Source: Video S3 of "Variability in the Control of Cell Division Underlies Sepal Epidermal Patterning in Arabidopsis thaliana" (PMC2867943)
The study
The authors combine live imaging and computational modelling to ask how cell division, endoreduplication (DNA replication without division) and growth relate to the range of cell sizes in the outer epidermis of the sepal, the green outermost floral organ.

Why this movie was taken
It is one of the wild-type time-lapses used to follow individual cells and their descendants. It shows one living sepal primordium as 3D renderings of confocal stacks, with neighbouring flowers cropped away. The caption does not list the markers; in the matching figure, gold is epidermal nuclei (pATML1::H2B-mYFP) and green is cell walls (propidium iodide). Nuclear size is used as an indication of DNA content. Coloured dots were added by hand: a cell and all its progeny carry the same colour; not every nucleus is tracked. The black vertical line is an export artefact. Imaged every 6 h for a stated 102 h; the file has 17 frames, so the exact time of each frame is unsure. No clock or scale bar is visible in the frames supplied.

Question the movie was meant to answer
When and where does each tracked cell divide, if at all, and how does its nucleus change as the sepal grows?

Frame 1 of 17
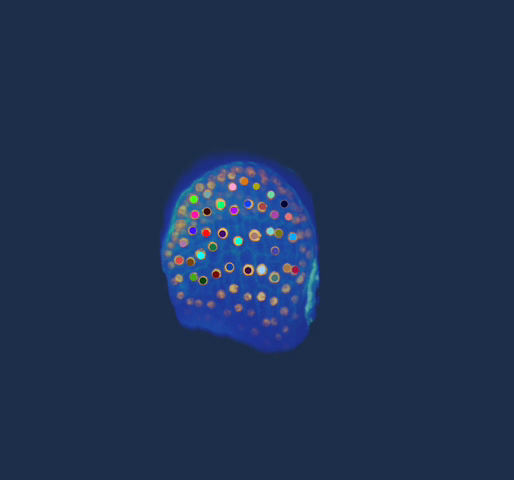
The young sepal is a dome of tissue wrapped in a single-layered outer epidermis, whose H2B-mYFP-labelled nuclei let each cell be followed. Epidermal cells here normally choose between two routes. They can stay in the mitotic cycle, splitting their volume between daughters with each division, or enter endoreduplication, copying DNA without dividing, so that cell and nucleus both keep enlarging. In mature Arabidopsis sepals this yields giant cells interspersed among much smaller ones. The tracking asks which cells stop dividing, when and where, with nuclear size as a proxy for DNA content.

At this stage the epidermis is still made of many small cells, judging by the close nuclear spacing and the faint walls between them. About forty founder cells are marked across the middle and upper blade, each with its own lineage label; nuclei at the margins and base are mostly untracked. Nuclear size is already uneven: one nucleus near the centre clearly exceeds its neighbours. It may have begun endoreduplicating, but a cell that has replicated its DNA before mitosis would look similar, so only its later behaviour can decide. A few closely paired nuclei, such as two just beside that large one, are probably recent sisters, though their division predates the movie.

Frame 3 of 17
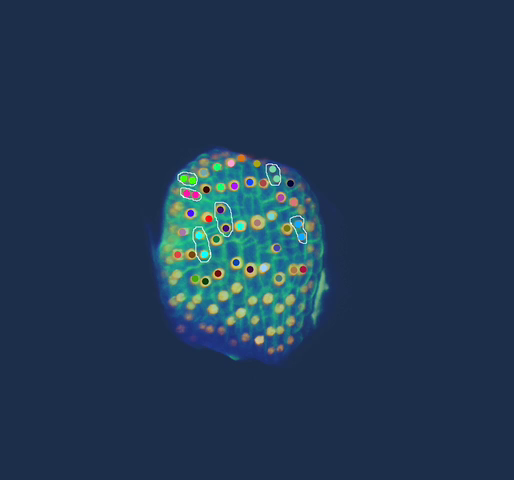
The epidermal cells are dividing one by one rather than in synchrony, as expected if each plant cell, fixed in place by its walls, runs its own cycle. One tracked upper-blade cell divides in the first interval and six more in the second, scattered across blade and flanks, so roughly one in six founders has divided. Most daughter nuclei separate along the sepal's length, adding cells to the lengthwise files; two neighbours on one flank instead place daughters side by side.

Two dividers, in the upper blade and near the centre, had rather large nuclei beforehand, probably replicated DNA in G2, so size alone does not mark endoreduplication. The big central nucleus has stayed whole and its projected area has grown by nearly half, but three other undivided cells, its neighbour and two nearer the base, have enlarged theirs almost as much. The growth therefore fits general growth or progress through S phase and G2 as well as endoreduplication, and brighter H2B signal may exaggerate it. The closely paired nuclei beside it have moved apart, consistent with recent sisters settling into separate cells. Clearer walls reflect stronger propidium iodide signal, not necessarily wall thickening.

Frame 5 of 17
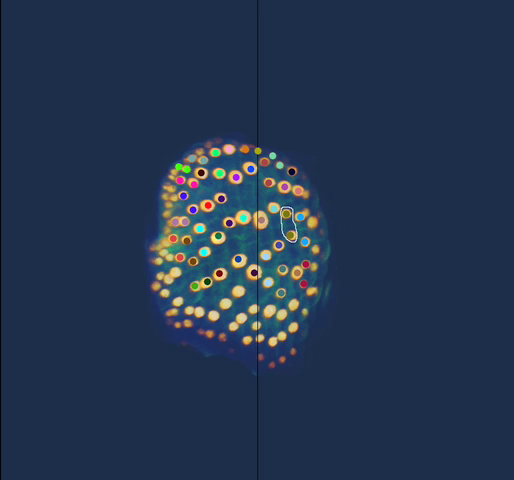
The epidermis is separating into dividing cells and a set that stays whole while its nuclei enlarge. Ten more founders divide, nine in the first 6 h and one in the second, so about 17 of roughly 40 have now split; none has visibly divided twice. The uneven timing may be partly chance, since neighbouring cells still divide at different times. Most new sisters separate along the sepal's length, but two pairs on one flank lie side by side, adding width there.

Most of these divisions fall toward the flanks, while several central and upper-blade cells remain undivided. The big central nucleus, its immediate neighbour and two nearer the base now clearly exceed the recent daughters. These four probably have replicated DNA and may be entering endoreduplication, but a long G2 is still possible, and the stronger H2B signal may exaggerate their size. Tracked nuclei have generally moved apart as the sepal expands, so growth continues in both dividing and undivided cells.

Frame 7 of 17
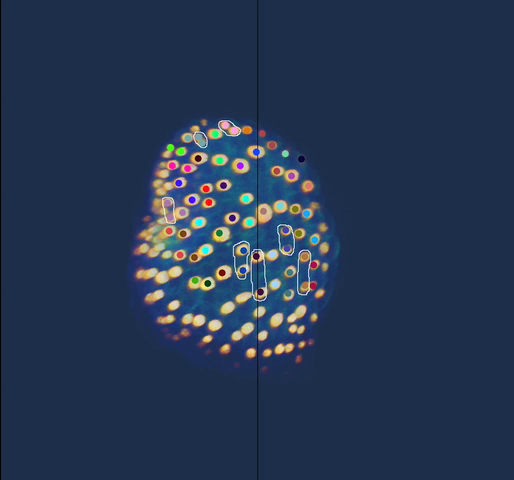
Several cells that looked like candidates for endoreduplication have instead entered mitosis. Of the four large nuclei I singled out last time, the central cell's neighbour splits in the first 6 h and the two nearer the base in the second. Their size therefore most likely reflected G2 DNA and perhaps general growth, correcting my suggestion that they were entering endoreduplication. The big central nucleus alone of the four stays whole, and it is now the largest, which strengthens its case.

Ten tracked divisions occur, three then seven, so timing remains uneven. Seven are first divisions, bringing about 24 of roughly 40 founders through one. The other three are the first second-round divisions: one daughter divides again in a lineage near the tip and in two on the opposite side, while its sister stays whole, so even sisters differ in cycle timing. Most new sisters lie lengthwise. The undivided upper-blade cells keep enlarging their nuclei, but these three reversals caution against calling them endoreduplicating yet.

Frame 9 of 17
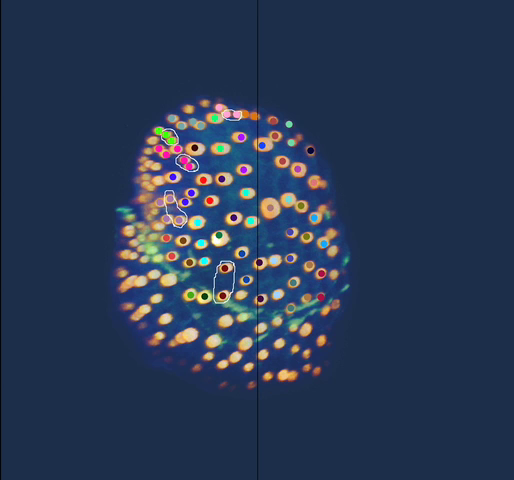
The blade is splitting more clearly by behaviour: cells toward the tip and one flank keep cycling, while the big central cell keeps enlarging its nucleus without dividing. I count twelve clear tracked divisions, seven then five. Only three are first divisions, bringing about 27 of roughly 40 founders through one; eight are second-round and one third-round.

One lineage on the flank near the tip goes from two cells to four to five, so one new daughter divides again by the next 6-h image. Such fast divisions could mark an early stomatal lineage, but that is a guess; no stomata are visible. Second divisions here are often oblique or sideways, whereas central and basal pairs still separate lengthwise.

A large upper-blade nucleus and one nearer the base finally divide, again showing that delay is not exit. The central nucleus now far exceeds the others, making endoreduplication the best explanation. Several other undivided upper-blade nuclei also enlarge, as the whole sepal lengthens and widens, but their fate stays open.

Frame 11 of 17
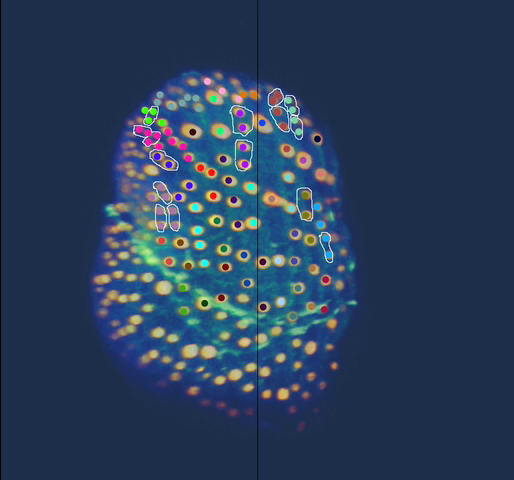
The epidermis is now sharply split between cells that keep cycling and large-nucleated cells that keep growing. I count about 28 tracked divisions, 13 then 15, but only three are first divisions, bringing roughly 30 of 40 founders through one. Division first peaks in the central files, then shifts to the flanks and upper blade, so my picture of cycling confined to the tip and one flank was too narrow.

The fast lineage near the tip goes from five cells to nine, and on the same flank two sisters born by the previous note's last image each divide again within 12 h. One central cell with a large, very bright nucleus also divides, so it was probably in G2 or entering mitosis.

Several upper-blade nuclei remain whole and larger, making endoreduplication more likely there. The giant central nucleus first swells further, then loses its round outline: it becomes elongated, mainly across the sepal, and its projected area falls by roughly 40% within 6 h, though it does not split. Simple growth cannot explain such shrinkage. The chromatin may be rearranging for mitosis, or the nucleus may have been deformed or tilted; contact or overlap with its newly divided neighbour's nucleus blurs the shape.

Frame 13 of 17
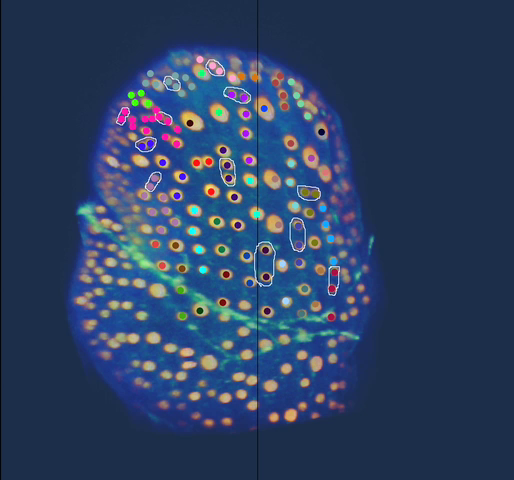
The giant central cell has divided after all, so my reading that it had left the mitotic cycle was wrong, and its contracted, stretched nucleus at the last note may have been the start of that division. Within 6 h its two daughter nuclei lie far apart along the sepal's length, each with a bit over half the projected area the mother's nucleus reached, and they stay larger than most neighbours. The mother may have been in an unusually long G2, or have endoreduplicated and then re-entered mitosis. Nuclear size cannot separate these, but cells that enter endoreduplication are thought almost never to return to mitosis (PMC12599956), which favours the long G2.

I count 17 tracked divisions, five then 12. The giant's is the only first division, so nearly all cycling now occurs in lineages that have already divided. The fast flank lineage grows from nine cells to about 13. Central and basal pairs still separate lengthwise, while one near the tip and one on each flank lie side by side. Division also continues below the tracked region: an untracked basal cell is caught with two flattened, parallel nuclei close together, probably late mitosis.

Several undivided upper-blade cells keep enlarging their nuclei as the sepal expands around them. They are now the strongest endoreduplication candidates, though the giant shows that a large nucleus does not guarantee exit.

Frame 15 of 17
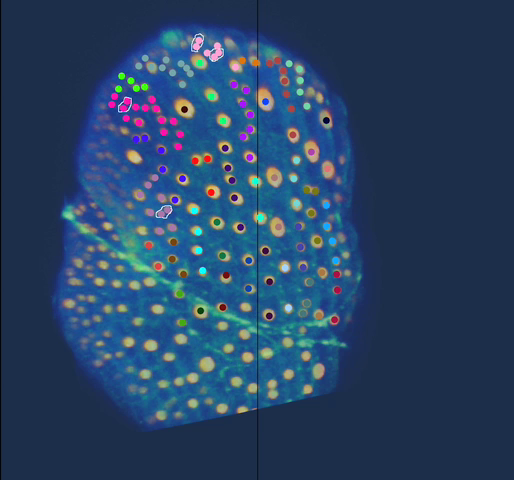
Division is thinning out in the tracked blade, and the large nuclei, which had been swelling, now hold roughly steady. I count 17 tracked divisions, 13 then only four. None is a first division, so the founders still whole stayed out of mitosis throughout. The 13 are spread over the tip, upper blade and both flanks, with two nearer the base; the last four are confined to the tip, the fast flank lineage (now about 15 cells) and a lineage further down that flank. One tip lineage goes from four cells to seven. The drop could mark the end of proliferation in this part of the sepal, or just the uneven timing seen before.

The small, often oblique divisions still fit early stomatal lineages. On the opposite flank, a side-by-side pair born by the last note's image stays closely apposed while its H2B signal fades below that of its lineage mates. Young guard-cell pairs in a KRP1-overexpressing sepal from the same study look similar, so these are probably guard cells, though no pore is visible.

One upper-blade cell with a large nucleus, itself the product of an earlier division, splits into two fairly large daughters. The remaining whole upper-blade cells and the giant's two daughters keep large nuclei, but most change in projected area by about 10% or less. Endoreduplication remains probable there, and exit from mitosis may come after different numbers of divisions, yet this interval adds no clear sign of further DNA replication.

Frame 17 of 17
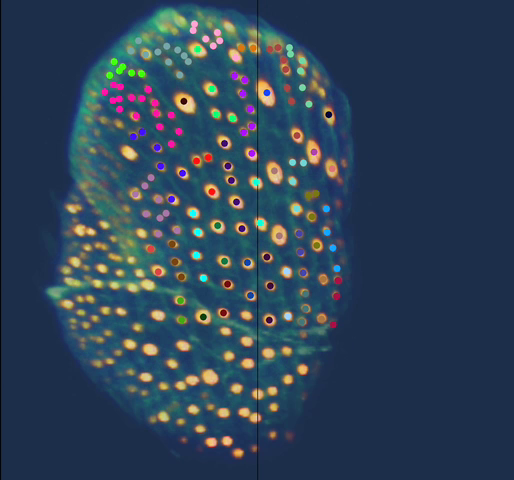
Division is now rare in the tracked epidermis, while the sepal still grows, but slowly: undivided cells in the upper blade and near the base move apart lengthwise by about 7% in 12 h, against roughly a quarter to a third in the first 12 h. I count only five divisions, four then one, after 13 and four in the previous two intervals, so proliferation is probably declining here, though the movie ends too soon to prove it. The tracked cells lie mostly in the middle and upper sepal. Division and fast growth usually stop first at the tip and last at the base (PMC9931181), so the untracked base may still be active.

Three divisions are in lineages near the tip or on the fast flank, whose most prolific family reaches about 16 cells. Another is a small upper-blade cell, and the last is a moderately large-nucleated cell there; both place daughters side by side. The small cell's daughters have faint nuclei, resembling the probable guard-cell pair on that flank.

The followed founders number 37; one more, near the tip, dropped out of tracking early. Six never divide, five in the upper blade and one near the base. The upper-blade nuclei and the giant's daughters are among the largest, but their slight enlargement since the last note is no more than brighter H2B signal could produce. Small-celled lineages lie between them, so very different cell sizes probably arise from leaving mitosis at different times and growing afterwards. DNA content and final fates remain unmeasured here.

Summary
The sepal epidermis grows as one connected sheet, but each cell runs its own cycle. Cells that divide share growth among daughters; cells that stop can keep enlarging and probably endoreduplicate. Taking 6 h per frame (17 frames span 96 h, not the stated 102), 37 founders followed throughout became about 143 cells; a 38th, near the tip, dropped out of tracking after frame 6.

By frame 7 (~36 h), about 24 founders had divided, mostly lengthwise and without synchrony. Second-round divisions began in frames 5–7 (~24–36 h). Division was highest in frames 10–11 (28 events), dipped to five in frame 12, returned to 25 in frames 13–14 (~78 h), then fell to nine in the last 18 h. Growth slowed too: lengthwise spacing of undivided cells rose about 58% in the first 24 h but 15% in the last. Late tracked divisions were concentrated near the tip and on one flank; the untracked base was not scored. The large central cell divided only between frames 11 and 12. Cells leaving mitosis at different times probably produce much of the size range.

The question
The movie answers the first part clearly for tracked cells, to within 6 h. Thirty-one of 37 founders divide, at scattered times. Lineages in the middle and toward the base mostly end with two to four cells, while several at the tip and flank reach six to 16 (frames 9, 13 and 17). Five undivided founders lie in the upper blade and one near the base.

It answers the nuclear part only partly. Nuclei of several undivided upper-blade cells roughly double in projected area between frames 5 and 13, then change little to frame 17; recent daughters usually start smaller. But several large nuclei later divided, so size does not prove endoreduplication, and varying H2B brightness affects apparent size. Cells undivided at the end could still divide.

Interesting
1. The central cell's nucleus grew about threefold in projected area by frame 10, contracted in frame 11, and had divided by frame 12 into two large-nucleated daughters. It may have had a very long G2 or returned to mitosis after endoreduplicating; return is thought to be very rare (PMC12599956), which favours G2. The division is certain, the cause open. Calibrated H2B or DNA-stain intensity, combined with S-phase and CYCB1;1 reporters, could separate these.

2. The tip and one flank kept dividing longest among tracked cells, with small, often oblique divisions; the six largest lineages there and nearby hold about 40% of tracked cells. Some may be stomatal lineages. On the other flank, one side-by-side pair stays apposed while its H2B signal fades (frames 13–17), like guard-cell pairs in a KRP1-overexpressing sepal of this study. The clustering is clear; the pair's identity is probable, that of the lineages a guess. SPEECHLESS or MUTE reporters and *speechless* mutants would test it.

3. Cells within one clone diverge: a tip lineage contains one large-nucleated cell that stopped dividing beside about six small relatives (frames 13–17). The decision to stop therefore seems not fixed in the founder, though final fates are unseen. I am fairly confident of the divergence. Imaging to maturity with cell outlines, and comparing sister birth size and cell-cycle inhibitor levels, could show what separates them.

